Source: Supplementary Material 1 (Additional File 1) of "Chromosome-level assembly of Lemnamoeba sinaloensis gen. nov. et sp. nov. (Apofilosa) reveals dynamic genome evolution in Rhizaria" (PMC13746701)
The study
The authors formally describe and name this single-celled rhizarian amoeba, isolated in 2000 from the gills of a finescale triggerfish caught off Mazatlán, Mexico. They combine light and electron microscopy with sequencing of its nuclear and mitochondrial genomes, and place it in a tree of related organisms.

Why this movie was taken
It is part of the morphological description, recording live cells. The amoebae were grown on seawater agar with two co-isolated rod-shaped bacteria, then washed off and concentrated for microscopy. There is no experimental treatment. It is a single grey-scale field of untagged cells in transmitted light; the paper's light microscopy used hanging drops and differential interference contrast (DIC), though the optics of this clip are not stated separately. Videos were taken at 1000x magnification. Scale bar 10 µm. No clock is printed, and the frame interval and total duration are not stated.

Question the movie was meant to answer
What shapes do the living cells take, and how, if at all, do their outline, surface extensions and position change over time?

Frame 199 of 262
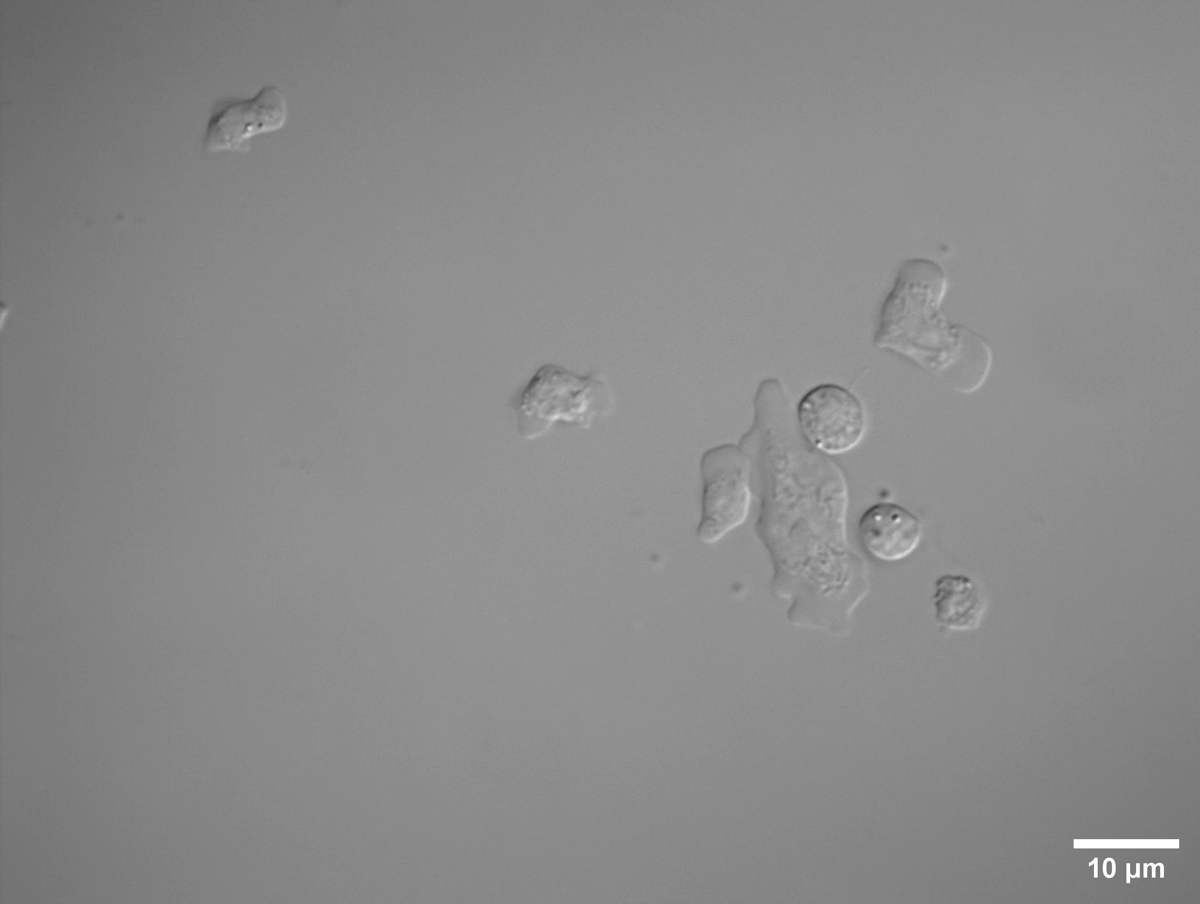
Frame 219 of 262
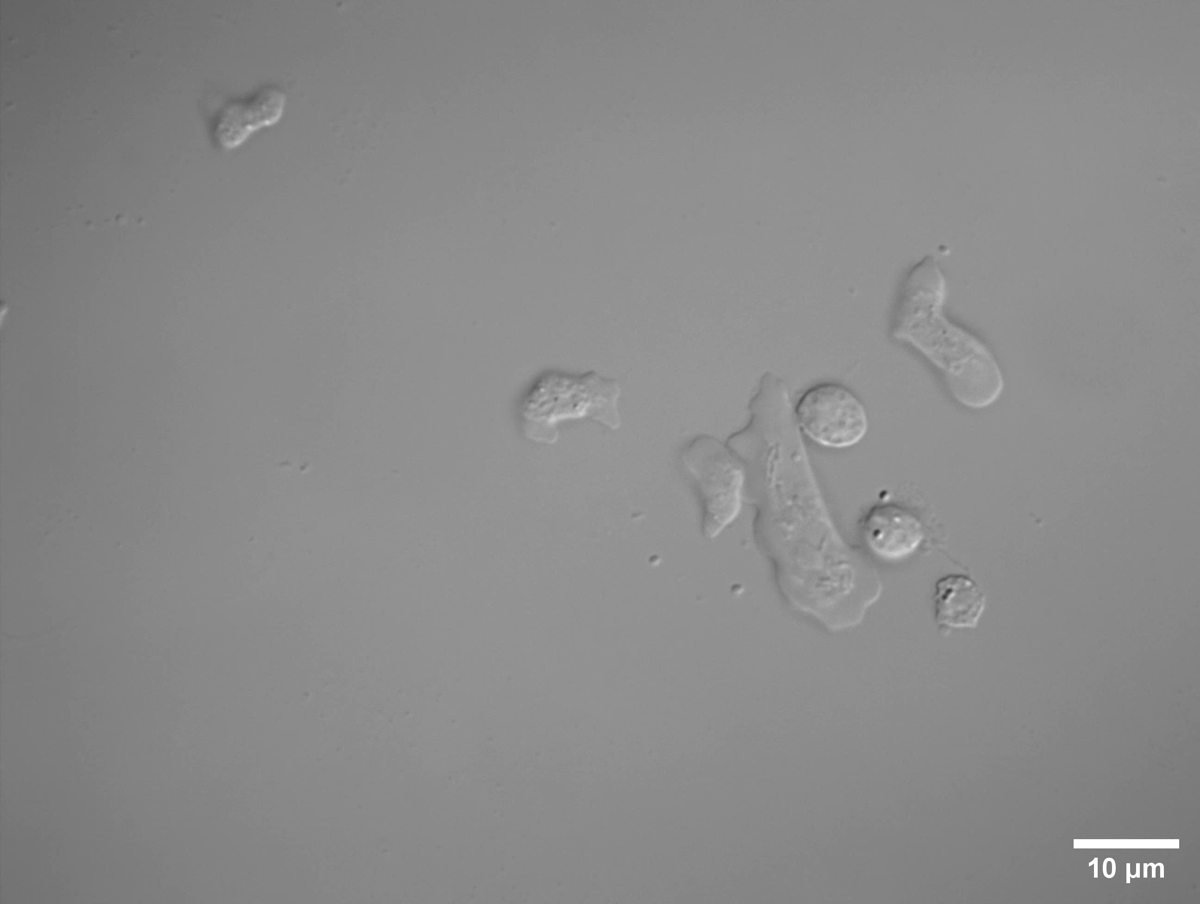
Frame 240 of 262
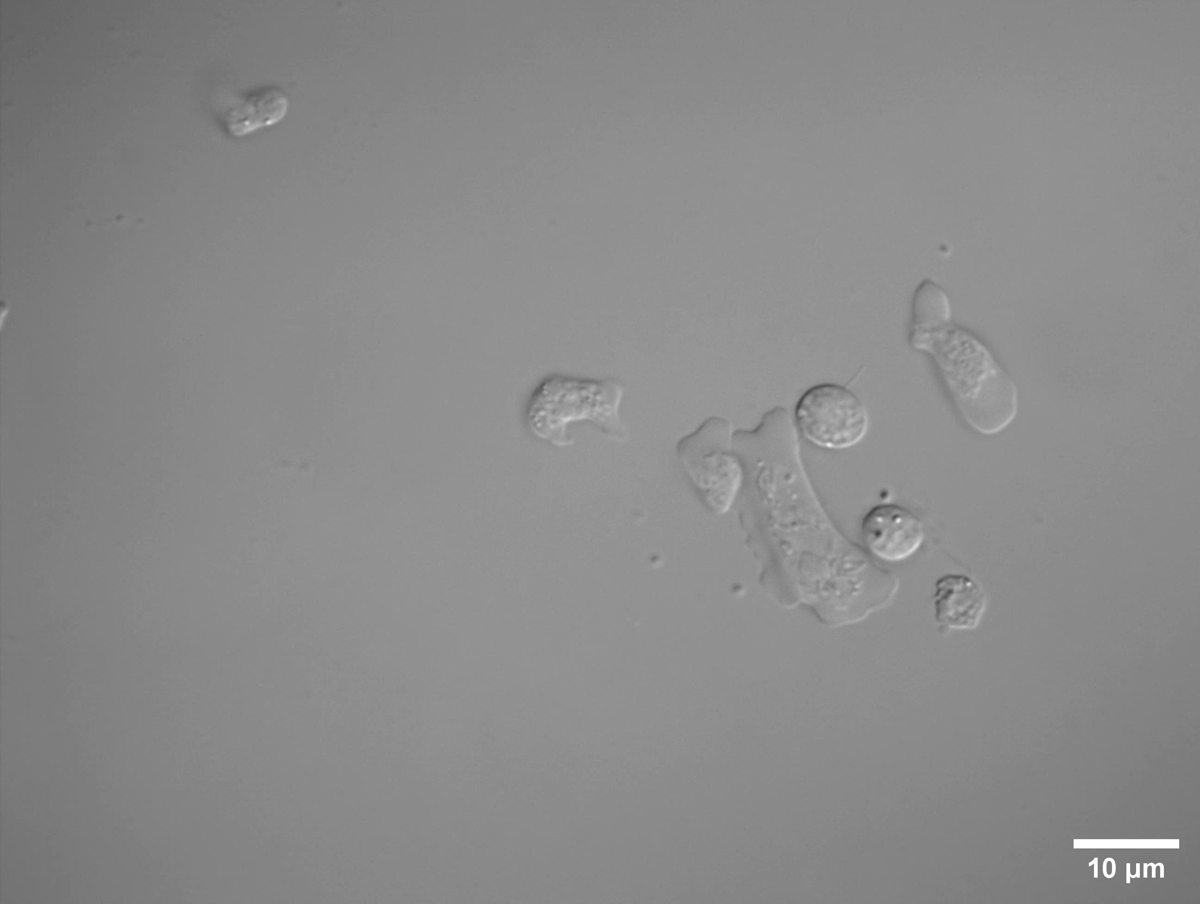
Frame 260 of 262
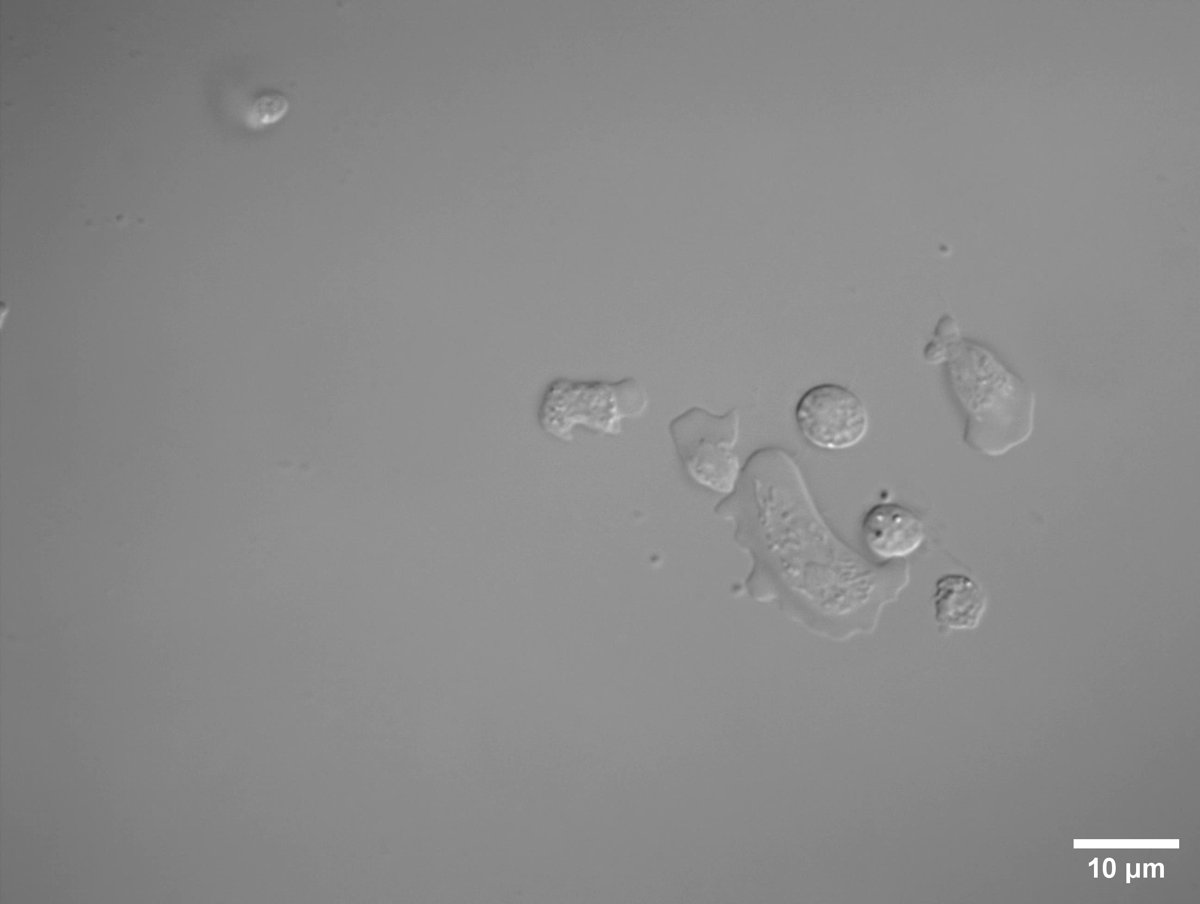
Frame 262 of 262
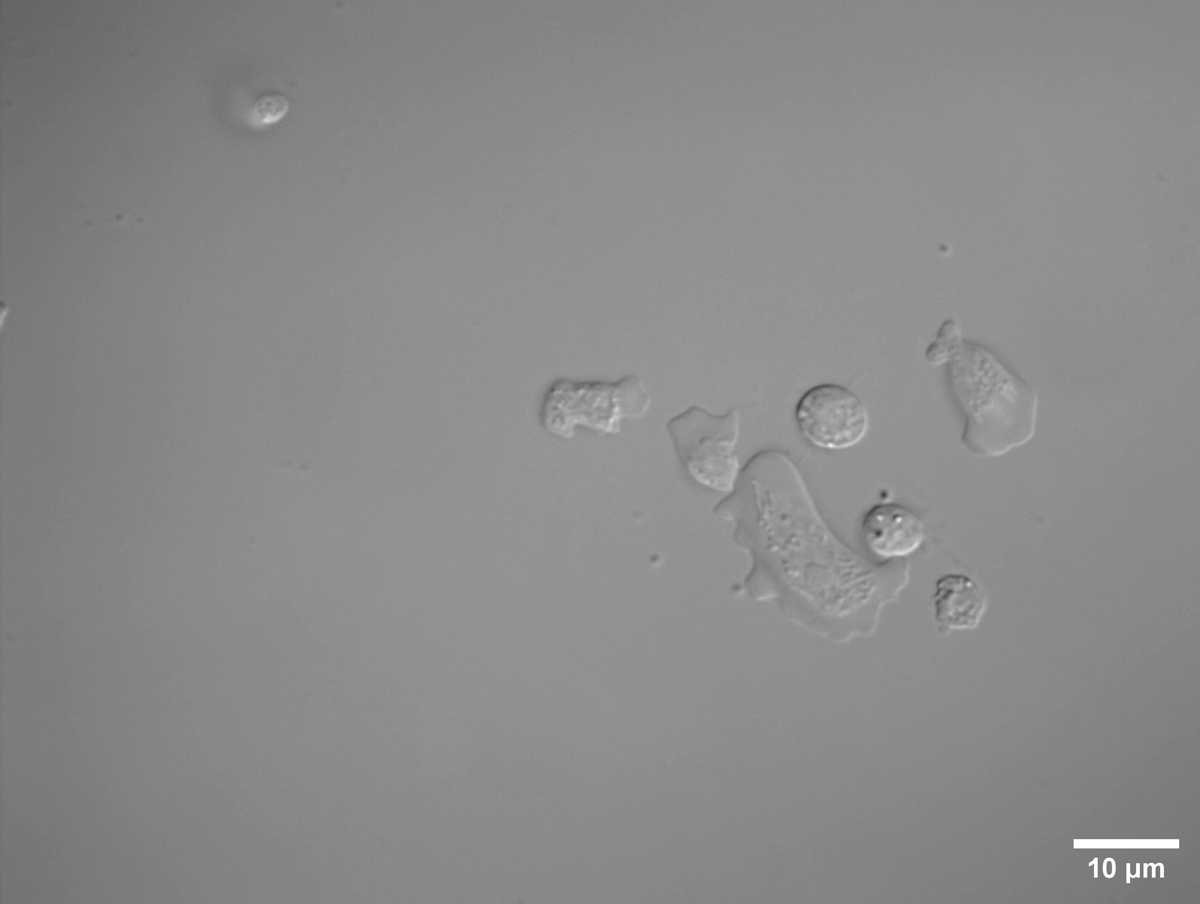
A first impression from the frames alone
A fringe of short fine strands surrounds the outward side of a compact cell. Seen: when focus drops toward the substrate, short, fine, roughly radial strands appear on the side of the round cell facing away from the flattened mass; they vanish when focus rises again by about 239. They differ from the broad hyaline lobes of the crawling cells. Inference: they could be thin pseudopodia or adhesion filaments of the round cell, a hidden extension type for this amoeba, or retraction fibres left by the mass that once covered this ground. Their radial arrangement about the round cell favours the first idea, while their position on the former footprint of the mass favours the second.

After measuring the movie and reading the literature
Fixed speckled band beside a rounded amoeba
Beside one rounded amoeba lies a 2-µm band of tiny dots that stays fixed to the surface while the cell shifts, so it looks more like material or anchored threads left on ground a neighbour had covered than like the cell's own moving arms, though stuck bacteria are not excluded.

In this film of living Lemnamoeba, crawling cells push broad clear lobes around a few rounded ones. The first reader saw a fringe of fine radial strands around the outward side of the lower round cell when focus reached the surface.

What cannot be settled comes first. There is one band, at 1 of 3 rounded or compact cells, in the only movie. The ground was already covered at frame 1, so whether the dots predate the neighbour is untestable. What they are made of is untested.

The band itself is real: about 2 µm wide, dots about 0.7 µm apart, several times the contrast of most empty ground, and the same from frame 220 to 232. Three parts of the description fail. It covers about a third of the circumference rather than the whole outward side. Its blurred dots persist from frame 128 to 260, at least in the right strip, so focus reveals it rather than creating it. And the strands do not point reliably outward: their direction stays between -22° and -47° while the radius swings from -65° to +2.5°. The optics favour that diagonal, so 'radial' is probably in large part a DIC effect.

The strongest test is motion. From frame 129 onwards the round cell slid about 1.6 µm, with similar movement in independent circle fits. The right-strip dots moved no more than a pixel, like loose debris. So that strip is fixed to the surface. This speaks against waving or extending pseudopodia; static anchored threads would pass.

Who left it remains open. All 14 marked dots lay under the flattened mass earlier, against 1 of 14 ever under the round cell in 14 sampled frames. That favours the mass, or an origin before filming. But five other patches of vacated ground show no fringe, three of them as clean as background, and the outer limit fits a circle about the round cell (SD 3.3 px) better than the mass's edge (4.4-8.1 px). I put anchored residue or threads at about 55%, and stuck bacteria or debris at about 25%, since two bacteria are abundant in the culture.

The paper describes long filiform adhesive filaments; the passages read mention no short band, and Figure 1 could not be opened. The nearest paper opened reports retraction fibres and stationary vesicles in Dictyostelium. What is left as new is one possible instance in another lineage. Filming isolated cells as they round up at the surface plane, with membrane and DNA stains, would separate residue from bacteria.

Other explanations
(a) Bacteria or secreted debris stuck beside the cell, about 25%. For: dots about 0.7 µm apart, near resolution; specks lie elsewhere on the surface; two co-cultured rod bacteria are abundant; the band's elongation is not clearly radial. Against: confined to one strip; no clear rods resolved.
(b) Active fine pseudopodia of the round cell, about 10%. For: concentric outer limit. Against: no visible motion in 219-233, the same right-strip pattern from 128 to 260, and the cell slid relative to it. Tip-anchored static threads would survive these tests.
(c) Optical ringing or compression, about 3%. Against: absent at the upper round cell's free side, and the right-strip pattern recurs at another focus. DIC probably does impose the apparent strand direction.
(d) Other, including remains of a dying cell or a mucous coat, about 7%: no evidence either way.

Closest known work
Nearest: PMC12887596 (opened, passages): Dictyostelium leaves retraction fibres and stationary vesicles as it crawls on glass. Same: amoeboid cell, surface-fixed residue. Differs: fluorescent markers, unrelated lineage, trails rather than a band.
PMC13746701 (opened, passages): same species, long filiform adhesive uroidal filaments. Differs: trailing filaments, not a 2-µm speckled band.
PMC12528690 (opened, passages): retracting apoptotic human cells leave a surface-anchored membrane footprint, seen only at the basal plane. Differs: mammalian, dying cells.
PMC9197732 (opened, passages): Dictyostelium adhesion foci stationary to the surface, but under the cell.
PMC10770858 (opened, passages): rhizarian lobose amoeba Rosculus with uroidal structure; no fringe in the passages.
PMC9106588 (abstract only): retraction fibres at mitotic rounding.
Left as new: one possible example of such residue in this species, unproven.

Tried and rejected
Noise: rejected by frame-to-frame repeat and the random-box null. New structure at 219: right-strip dots seen from 128. Radial strands: not supported. Fringe common to rounded cells: not at 2 of 3. Deposit by the round cell passing over the ground during filming: 1 of 14 dots. General footprint of the mass: no fringe in 5 vacated boxes. Segmenting the cell centre by local contrast was unstable and was replaced by rim matching and circle fits. These disagree by several px in out-of-focus frames, and vertically at frame 1 (rim match +4, circle -2 from the final position). View_frames gain saturated and was not used. No frame interval, so no rates.

